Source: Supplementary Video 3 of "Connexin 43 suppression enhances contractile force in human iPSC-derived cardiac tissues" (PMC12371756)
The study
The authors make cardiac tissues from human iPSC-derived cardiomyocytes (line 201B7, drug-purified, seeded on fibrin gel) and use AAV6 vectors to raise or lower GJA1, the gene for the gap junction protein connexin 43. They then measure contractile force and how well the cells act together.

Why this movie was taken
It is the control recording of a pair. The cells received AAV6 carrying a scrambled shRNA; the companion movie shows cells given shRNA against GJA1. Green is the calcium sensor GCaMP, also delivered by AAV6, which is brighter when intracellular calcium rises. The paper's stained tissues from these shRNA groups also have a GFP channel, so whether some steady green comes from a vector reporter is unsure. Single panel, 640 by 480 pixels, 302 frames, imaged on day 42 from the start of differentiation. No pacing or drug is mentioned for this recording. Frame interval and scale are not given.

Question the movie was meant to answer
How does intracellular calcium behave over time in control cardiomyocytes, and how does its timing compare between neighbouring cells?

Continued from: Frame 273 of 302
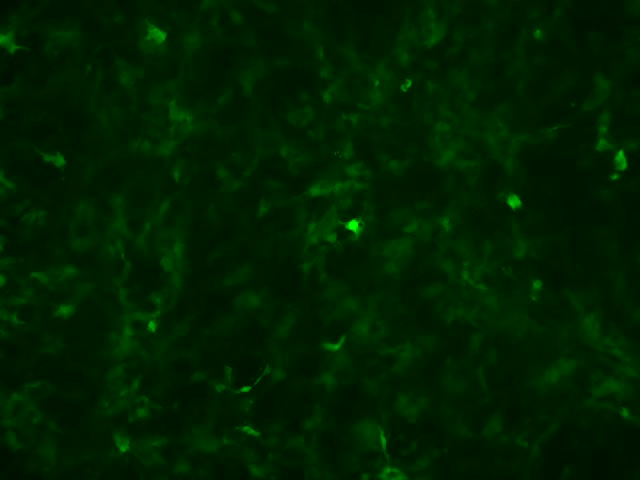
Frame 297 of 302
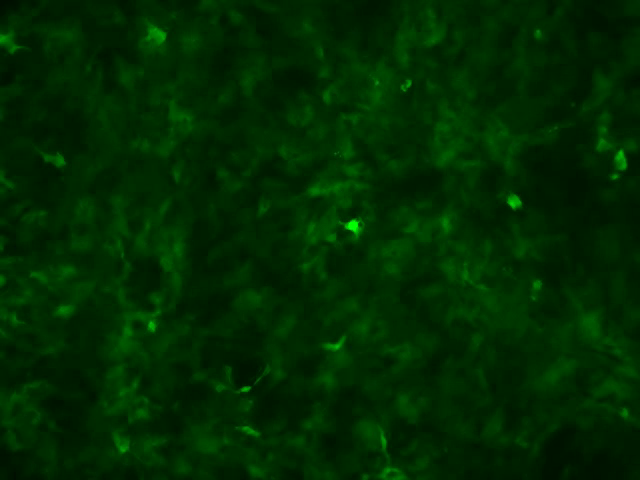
The sheet fires a third calcium transient after a longer rest. GCaMP stays level in the dim cardiomyocyte layer through frame 293, takes a first small step at 294 and is about 30% above rest by 297, on all sides. An action potential has probably again triggered calcium entry and sarcoplasmic reticulum release across the tissue. The same patches brighten as before, while the compact bright cells change little in proportion.

The beat did not come near frame 280, as the first interval predicted. Its onset at 294 makes the second interval about 147 frames against 133 for the first, roughly a tenth longer. The spontaneous rhythm is therefore not strictly regular. The pacemaker cells probably took longer to reach threshold, though two intervals cannot separate slowing from ordinary variability.

Neighbours that waited together through the longer pause now start to rise within about a frame of each other, which fits one shared trigger more than similar independent clocks. Shorter delays remain unresolved. Compact cells again begin to shift slightly in the same directions as before, so contraction is starting.

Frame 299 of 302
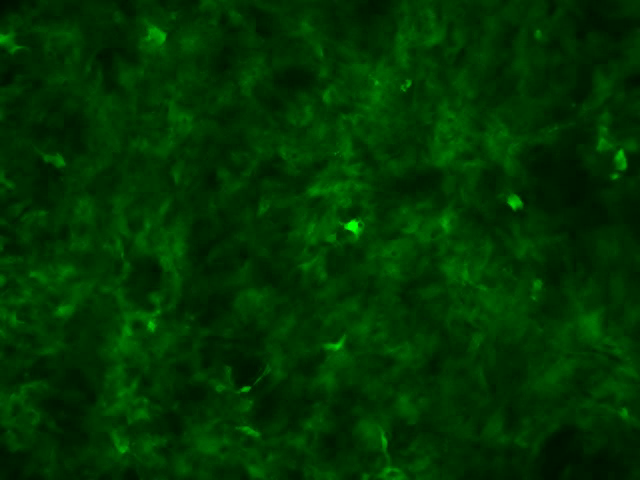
The third calcium transient is in its steep rising phase, with sarcoplasmic reticulum release and calcium entry outpacing removal throughout the cardiomyocyte sheet. GCaMP makes two large steps, at 298 and 299, which together about double its gain over rest, in the diffuse layer on all sides.

The patches that gain most are again those that responded in the first two beats, so the difference between them probably reflects sensor content or depth and not who fires first. No patch leads and no front travels, so the longer rest before this beat did not visibly loosen the shared timing. That fits intact coupling, though haze and video compression could still hide short delays.

The compact bright cells change little in proportion for a third time. They and the tissue around them are displaced along the same directions as in the earlier beats, so contraction again rises with calcium. With three frames left, this beat's peak and clearance will probably not be seen.

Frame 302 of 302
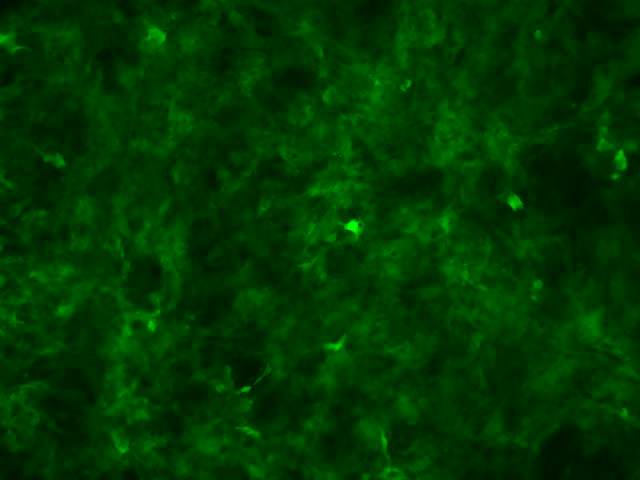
The cardiomyocytes are still in the rising phase of the third transient when the recording ends, with calcium release and entry still ahead of removal. GCaMP gains less per frame from 299 to 302, mainly in patches that also rose in the earlier beats, and none clearly falls. This is eight frames after onset, and the gain over rest is within a few percent of the first two beats at the same age, so the longer rest has not altered the early time course. The tissue is displaced much as it was then, so contraction also develops on schedule.

Across the movie, neighbours shared three upstrokes and two full recoveries, with no visible front or independent firing, although the interval lengthened from about 133 to 147 frames. The cells therefore stay together while their common rhythm varies, as expected of a coupled sheet. One compact cell stood apart, with a late, slow rise in both complete beats. Whether connexin 43 is required needs the GJA1 knockdown movie, and delays shorter than a frame remain unresolved.

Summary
This sheet of human iPSC-derived cardiomyocytes beats without reported pacing, and GCaMP follows its cytosolic calcium. Each upstroke probably reflects an action potential that opens L-type channels and triggers sarcoplasmic reticulum release; SERCA and sodium-calcium exchange then return calcium to rest.

The sheet rests until frame 13. Calcium rises across the field from frame 14, peaks around 26 to 28, declines slowly to about 46, then falls fast, with half recovery near 50 and a tail that reaches the starting level near 103. After a shared pause, a second transient starts at 147, peaks near 160 to 161, and repeats the slow shoulder and fast fall, with half recovery near 182. Its peak gain matches the first within about 1%. A third begins at 294 and is still rising when recording ends at 302. The intervals are about 133 and 147 frames; without a frame interval, they cannot be converted to seconds.

The tissue contracts with each beat. Cells are displaced by only several percent of their width, in local directions that repeat from beat to beat, and return as calcium falls.

Most scattered compact bright cells change little beyond the haze around them, so they probably carry steady reporter or a lasting calcium load; only the brightest is visibly saturated. One responds late and slowly, and at least one branched bright cell cycles with the sheet.

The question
The movie answers the question partly. Calcium in control cardiomyocytes cycles through a rise, a slower two-phase clearance and a long rest. Neighbours start to rise within about one frame of each other, with no travelling front, at frames 14 to 17, 147 to 149 and 294 to 299. Small differences of a fraction of a frame at onset, and about a frame at half rise in the first two beats, recur in the same places; they could be short delays or different rise shapes, and haze and video compression prevent a firm reading. Recovery is shared but less uniform, with half recovery spread over about ten frames. No cell visibly fires alone in either full pause.

Synchrony fits intact gap junction coupling but does not show that connexin 43 is required. In the companion recording, presumably the knockdown, the field also rises within about a frame, with about 189 frames between its two beats. Synchrony at this scale and speed therefore does not by itself distinguish the groups, and one field of each cannot establish a rate difference.

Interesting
1. The second interval is about a tenth longer than the first, yet neighbours stay together and the early rise is unchanged. The pacemaker may be slowing or simply variable. I am confident of the difference but not its cause. Longer recordings with voltage imaging, with and without pacing, would test this.

2. The same places recover late in both beats, including outlined cells that stand out around frames 53 and 181. The repeat is clear, but slower clearance, sensor content, lost haze or movement could explain it. My confidence in slower clearance is low to moderate. Confocal, ratiometric imaging of single cells, with SERCA or exchanger inhibition, would separate these.

3. One compact bright cell keeps rising while its neighbours decline, peaks around frames 44 to 53 and again around 181 to 185, and fades through the following pause. It may be a weakly coupled or non-myocyte cell, or one buffering calcium with much sensor. I am fairly sure of the delay, since it outlasts most of the movement, but unsure of the cell's identity. Staining the same cell for troponin T, vimentin and connexin 43, and imaging a red calcium dye alongside, would test this.

